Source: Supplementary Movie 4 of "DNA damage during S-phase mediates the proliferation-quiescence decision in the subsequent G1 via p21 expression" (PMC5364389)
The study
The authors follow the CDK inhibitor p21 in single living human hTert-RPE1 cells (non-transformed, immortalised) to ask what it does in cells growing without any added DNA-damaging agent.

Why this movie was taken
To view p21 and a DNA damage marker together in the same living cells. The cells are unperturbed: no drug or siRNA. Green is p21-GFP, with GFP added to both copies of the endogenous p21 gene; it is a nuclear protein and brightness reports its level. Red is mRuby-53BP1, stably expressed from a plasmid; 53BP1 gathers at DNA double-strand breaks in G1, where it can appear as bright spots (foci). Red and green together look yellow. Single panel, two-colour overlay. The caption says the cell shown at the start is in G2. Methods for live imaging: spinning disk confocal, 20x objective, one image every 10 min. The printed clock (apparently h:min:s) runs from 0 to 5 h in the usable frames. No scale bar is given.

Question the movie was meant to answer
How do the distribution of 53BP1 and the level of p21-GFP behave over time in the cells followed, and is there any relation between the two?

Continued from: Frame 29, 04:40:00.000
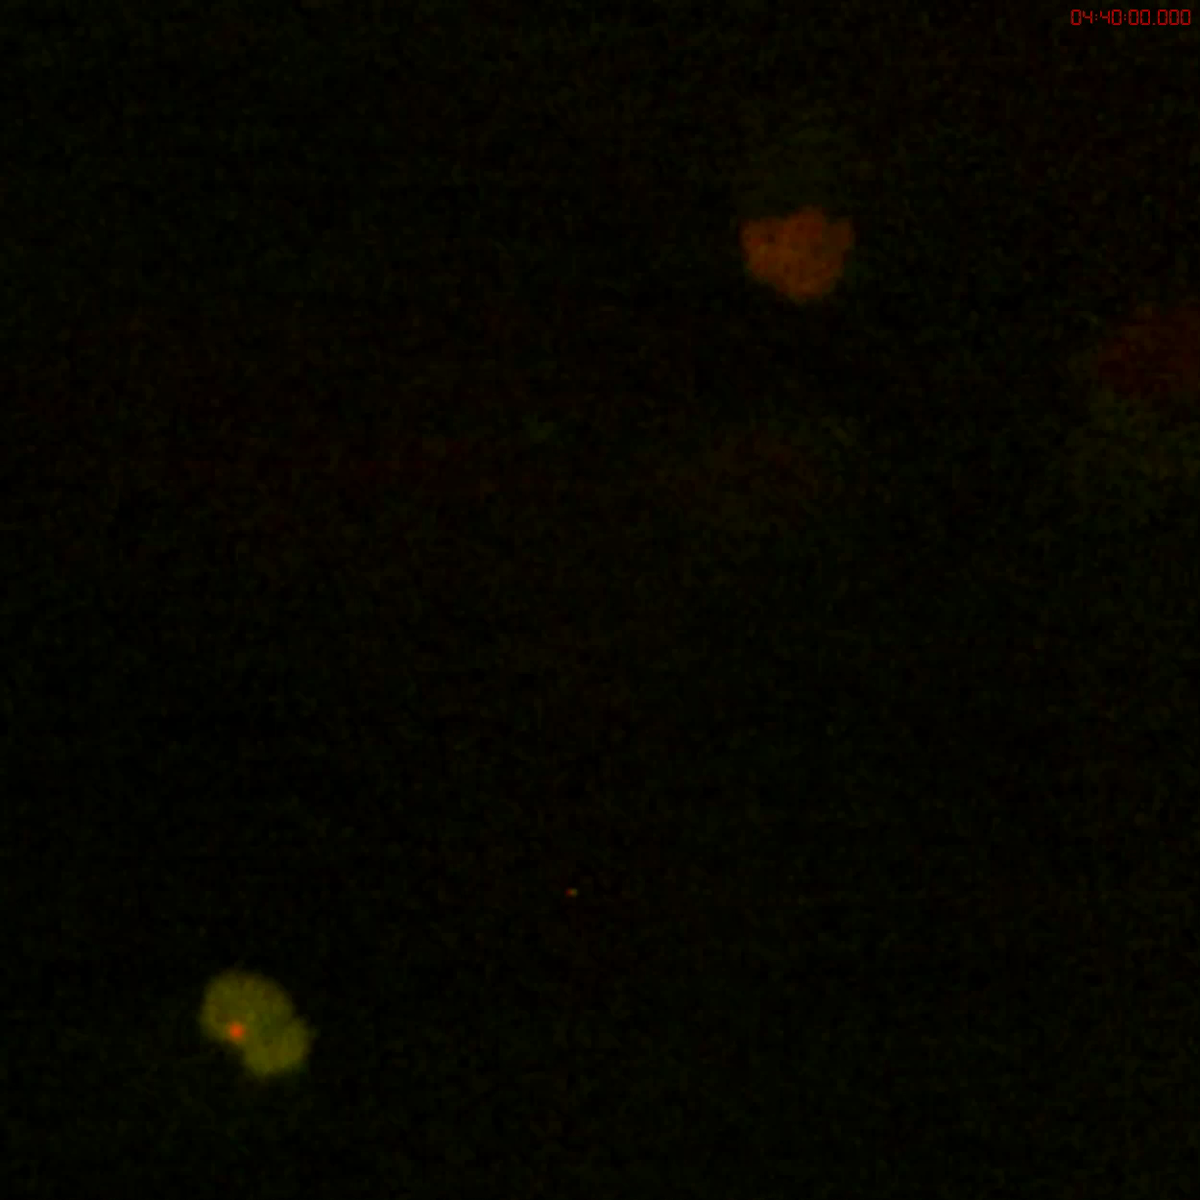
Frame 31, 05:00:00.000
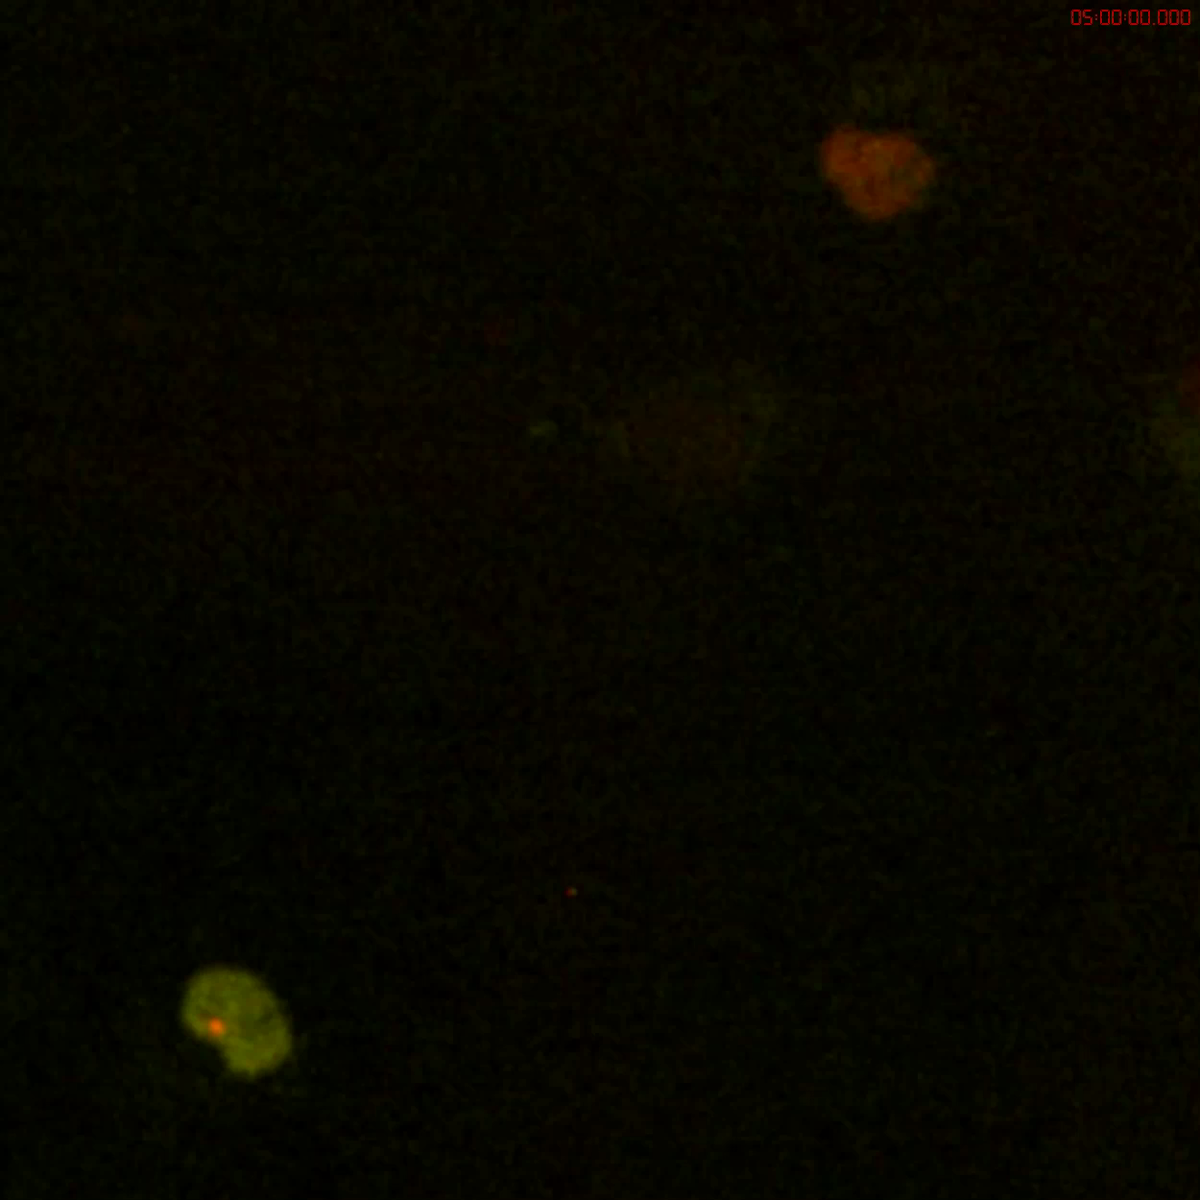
The damaged daughter ends the movie with p21 still climbing and 53BP1 still held at its remaining lesion, about 3 h 10 min after that site first became visible. p21-GFP has just overtaken diffuse 53BP1, first level with it at 04:50. It has risen by about a quarter since 04:40, while both nuclei also brightened by roughly a tenth to a sixth in 53BP1, so part of the step is shared. The damaged daughter now has about three times its sister's p21-GFP, so there is no plateau.

The focus keeps its place beside the groove, while the opposite notch has smoothed out, as expected of a flexible fold. The two daughters are about one nuclear diameter farther apart than at 04:40, and the sister remains 53BP1-dominated without a distinct focus.

In this pair, two 53BP1 foci came first, as the nuclei re-formed. A small p21 gain shared by both daughters followed, and only the daughter with foci then accumulated p21 strongly, from about an hour after they became clear. Its brighter early focus was gone by about 03:50, yet p21 kept rising with one focus left. That fits inherited damage driving p21 through p53, but neither causation nor G1 arrest is shown here.

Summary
An unperturbed RPE1 cell divides without visible delay, but only one of its daughters shows a DNA damage response. In other work, breaks or under-replicated DNA hold 53BP1 at chromatin foci in G1, and damage signalling through p53 induces p21, which inhibits CDKs (PMC5751214). From 00:00 to 00:50 the mother kept 53BP1 diffuse in its nucleus, with p21-GFP low. Its nuclear envelope had broken down by 01:00, it had cleaved by 01:20, and both daughters were re-importing 53BP1 by 01:40, when one already had two 53BP1-rich spots. At 01:50 the spot at its nuclear edge was a clear focus, with a weaker inner one. Both daughters gained the same small amount of p21-GFP by 02:00. Only the focus-bearing daughter then kept gaining: it pulled ahead from 02:50, had twice its sister's p21-GFP at 03:50 and three times at 05:00, when p21-GFP exceeded diffuse 53BP1. The original edge focus faded from 03:10 and was no longer distinct by 03:50, while the inner one strengthened by 03:30 and lasted to 05:00. The sister never formed a distinct focus and stayed low in p21. The daughters moved apart throughout.

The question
The movie partly answers the question. It clearly shows an association and an order in one sister pair: 53BP1 is diffuse in the mother (00:00), gathers in one daughter (01:50), and p21-GFP rises above the sister's about an hour later (02:50), then keeps building with a focus present (03:50, 05:00). The focus-free sister is an internal control with the same parent and imaging, and its early p21 gain (02:00) shows that a little p21 does not require visible foci. p21 does not track the number of foci, since it kept rising after the brightest early one was lost. One pair cannot show causation, the overlay and frame-to-frame brightness changes complicate measurement, and the 10-minute interval and single visible plane could miss small or earlier foci. p53 activity, CDK activity and G1 arrest are not reported.

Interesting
First, the damaged nucleus folds between its two lesions (03:00) and keeps that groove beside the durable focus (03:50, 05:00). A chromosome segregation error could have caused both the fold and the lesions, or their proximity may be chance. The position is clear, but the link is a guess. Live H2B and lamin imaging through mitosis, across many cells, could test it.

Second, both daughters gained equal p21-GFP between 01:50 and 02:00, and it then slowly declined in the focus-free sister while rising in the other. They may have shared p21 protein, p21 mRNA or p53 activity from the mother, with only the damaged one renewing it. Confidence in the equal gain is fair, but the source is a guess. p21 mRNA counts in sister pairs and a live p53 reporter would test it.

Third, the two lesions behaved differently: the focus that was brightest early lost its 53BP1 between 03:00 and 03:50, while the initially weak one gained and persisted. One lesion may have been repaired, or 53BP1 may have shifted between sites. The exchange is clear, but the smaller lobe tilting out of the plane cannot be fully excluded. Z-stacks with a second damage marker would separate repair from a change of plane.

